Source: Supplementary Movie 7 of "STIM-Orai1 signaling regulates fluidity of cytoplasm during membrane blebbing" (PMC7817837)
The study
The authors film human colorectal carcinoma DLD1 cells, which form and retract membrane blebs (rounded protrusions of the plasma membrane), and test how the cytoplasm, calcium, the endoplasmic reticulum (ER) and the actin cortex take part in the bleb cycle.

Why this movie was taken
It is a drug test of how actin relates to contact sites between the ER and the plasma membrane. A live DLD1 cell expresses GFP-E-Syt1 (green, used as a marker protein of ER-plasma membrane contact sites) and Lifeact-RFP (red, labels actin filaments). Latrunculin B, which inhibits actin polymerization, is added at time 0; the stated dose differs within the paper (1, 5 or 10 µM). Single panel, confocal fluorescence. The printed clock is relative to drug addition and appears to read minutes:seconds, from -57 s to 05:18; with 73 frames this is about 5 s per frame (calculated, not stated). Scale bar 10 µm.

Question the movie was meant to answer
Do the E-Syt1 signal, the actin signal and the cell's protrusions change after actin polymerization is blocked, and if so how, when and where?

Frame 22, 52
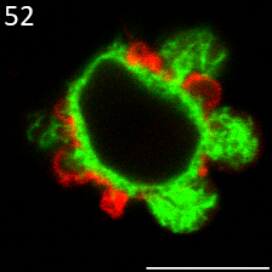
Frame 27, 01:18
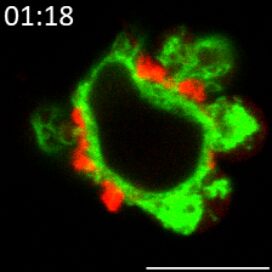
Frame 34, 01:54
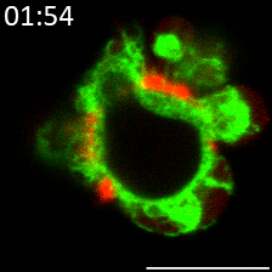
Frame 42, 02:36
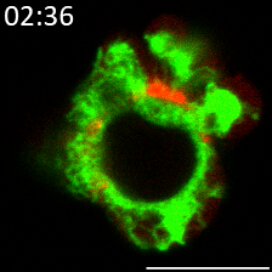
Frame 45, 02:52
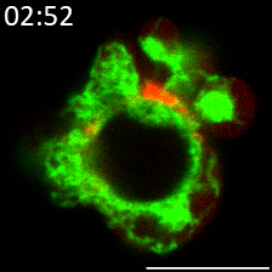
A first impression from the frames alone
ER condenses into smooth dense bodies inside bare blebs that stay round. Seen: ER that fills the rimless blebs as a meshwork at 00:52 becomes compact, smooth-edged masses (upper flank by 01:39, a second small ball by 02:15, the large bleb by 02:52). The bleb edge stays round and diffuse Lifeact fills the vacated space. ER shape and bleb shape are therefore separable, and the bleb is not simply pushing or pulling the ER. The simple expectation is that removing cortex lets ER spread along the membrane, yet here it also collapses away from it. Inference: lost anchorage or extension forces may let ER tension or adhesive stacking of overexpressed E-Syt1 membranes take over. Calcium-driven ER remodelling and ER swelling are alternatives.

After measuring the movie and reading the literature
ER clumps inside blebs lacking an actin rim
In one drug-treated cell, two measured blebs with no visible actin rim stayed round while the ER inside them went from a mesh to a compact ball; one rimmed bleb condensed its ER to a similar degree before the drug, but while it was retracting.

What cannot be tested here comes first: this is one cell in one plane, with no vehicle arm and no second latrunculin movie with an ER marker. Absence of a rim was judged by eye at raised gain, and green is saturated in the bodies.

Within that limit the observation holds. After latrunculin B, blebs without a Lifeact rim fill with ER meshwork. In both blebs measured, the ER became compact and smooth-edged while the bleb stayed round: right bleb, frames 22 to 52, ER spread 0.84 to 0.68 with radius 32 to 29 px; upper bleb, frames 28 to 54, spread 0.81 to 0.70 with radius 18 to 21 px. A third small ball was seen but not measured. The broad-based lower bleb is a counter-example: its dense mass dispersed.

Several measurements weaken the account. The largest step in the right bleb (0.81 to 0.72) spans a plane change at frames 36-42. Its dense area and mean green fall, so some ER may have left the plane or the bleb. The upper body lies partly outside its circle and later dims. Only the right body is seen to last after its bleb merges with the cell.

The first reader missed a control within the movie. Before the drug, 1 rimmed bleb condensed its ER to a similar degree (0.84 to 0.69) as it retracted; a second could not be measured. Movies 5 and 6 show ER leaving the membrane in untreated retracting blebs. Movie 5 uses Sec61b, so E-Syt1 overexpression is not needed for withdrawal. In those movies, however, late ER is often a hollow ring, not a ball.

My reading is that drawing in of bleb ER is ordinary late-bleb behaviour and, in these two blebs, went ahead without a visible rim or retraction. Cause is untested. Trapping by the remaining basal actin collar is the strongest rival; calcium, sectioning and protein stacking stay open. A swollen lumen is unlikely because Lifeact is barely reduced in the bodies.

Fig. 6b prints this state at 161 s without comment, while the text says latrunculin enlarges ER-membrane contacts. In the two measured blebs ER left most of the distal membrane, though threads remained, and elsewhere late ER patches lie along the lower cell edge, which fits the paper. So this qualifies, and does not overturn, its claim. Decisive tests: z-stacks with luminal ER and membrane markers, vehicle against latrunculin, in many blebs timed from their maximum.

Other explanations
1. Neck trapping: a residual actin collar isolates the ER piece, which rounds up. FOR: necked blebs hold the balls, the broad-based lower bleb disperses its mass. AGAINST: thickening starts on the distal side at frames 22-28 while ER is continuous with the base, and the right ball outlasts the neck. Not separable with 3 blebs. Probability 0.25.
2. Calcium-driven ER remodelling. FOR: Fig. 6c shows raised GCaMP in LatB blebs; PMC2668765 shows fast ER fission. AGAINST: one compact mass with threads rather than dispersed vesicles; the paper reports low calcium in retracting blebs, where ER also draws in. No calcium signal in this movie, so untested. Probability 0.12.
3. Sectioning and saturation: ordinary meshwork cut at another level, or ER leaving the plane. FOR: plane change at about frames 37-42, falling dense area and mean green. AGAINST: the upper body is compact by frames 31-36, before that change; solid bodies last for minutes. Without a z-stack it cannot be excluded as a contributor. Probability 0.12 as sole cause.
4. Stacking of overexpressed E-Syt1 membranes. FOR: bright, smooth, lasting body. AGAINST: forms within about 2 minutes; withdrawal is seen with Sec61b. A Sec61b latrunculin movie is missing, so untested. Probability 0.08.
5. Swollen ER lumen. AGAINST: Lifeact in the body core is about 2-10% below the void (43.4 v 47.9 at frame 52); bleed-through slope is noisy and axial blur weakens the test. A Lifeact-dark region is detectable elsewhere at frame 52 (inner/outer 0.69), but the automatic search lost it in later frames. Probability 0.03.

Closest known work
Nearest: PMC7817837 (opened; the source). Same: these cells; ER leaves the membrane in retracting blebs and the re-forming cortex is held responsible. Left as new: in 2 rimless blebs of 1 cell, ER condensed away from the membrane without a visible cortex or retraction, and 1 ball lasted to the end.
PMC2668765 (opened by keyword): fast reversible ER fission in neurons after NMDA/glutamate; dispersed fragments, no blebs or actin drug.
PMC2737311 (opened by keyword): calnexin-induced OSER in overexpressing cells, imaged 24 h after transfection; compact ER bodies, different trigger and timescale.
PMC13083957 (opened by keyword): bleb expansion study; no match for ER, Sec61, E-Syt or latrunculin.
PMC4632591, PMC11431639: search openings only, not opened; cortex-based bleb retraction model, and INF2 effects on ER shape.

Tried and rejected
Integrated green as a test of conserved ER: bodies saturate, single plane. Circle tracking for pre-drug frames 9-11 and for a second pre-drug bleb on the right (preR) slipped off the bleb; those numbers are unused, leaving 1 pre-drug control bleb, not 2. Right-bleb fits at frames 38-40 unstable. Movie 5 gap after frame 12 failed (threshold reached other membrane). Lifeact-dark region search failed after frame 52. Bleed-through slope -0.07 to 0.11, mostly near 0.02, noisy. Lifeact rim intensity and sensitivity to circle placement were not quantified. Ten literature searches gave no report of latrunculin condensing ER in blebs; abstract search is weak evidence of absence.

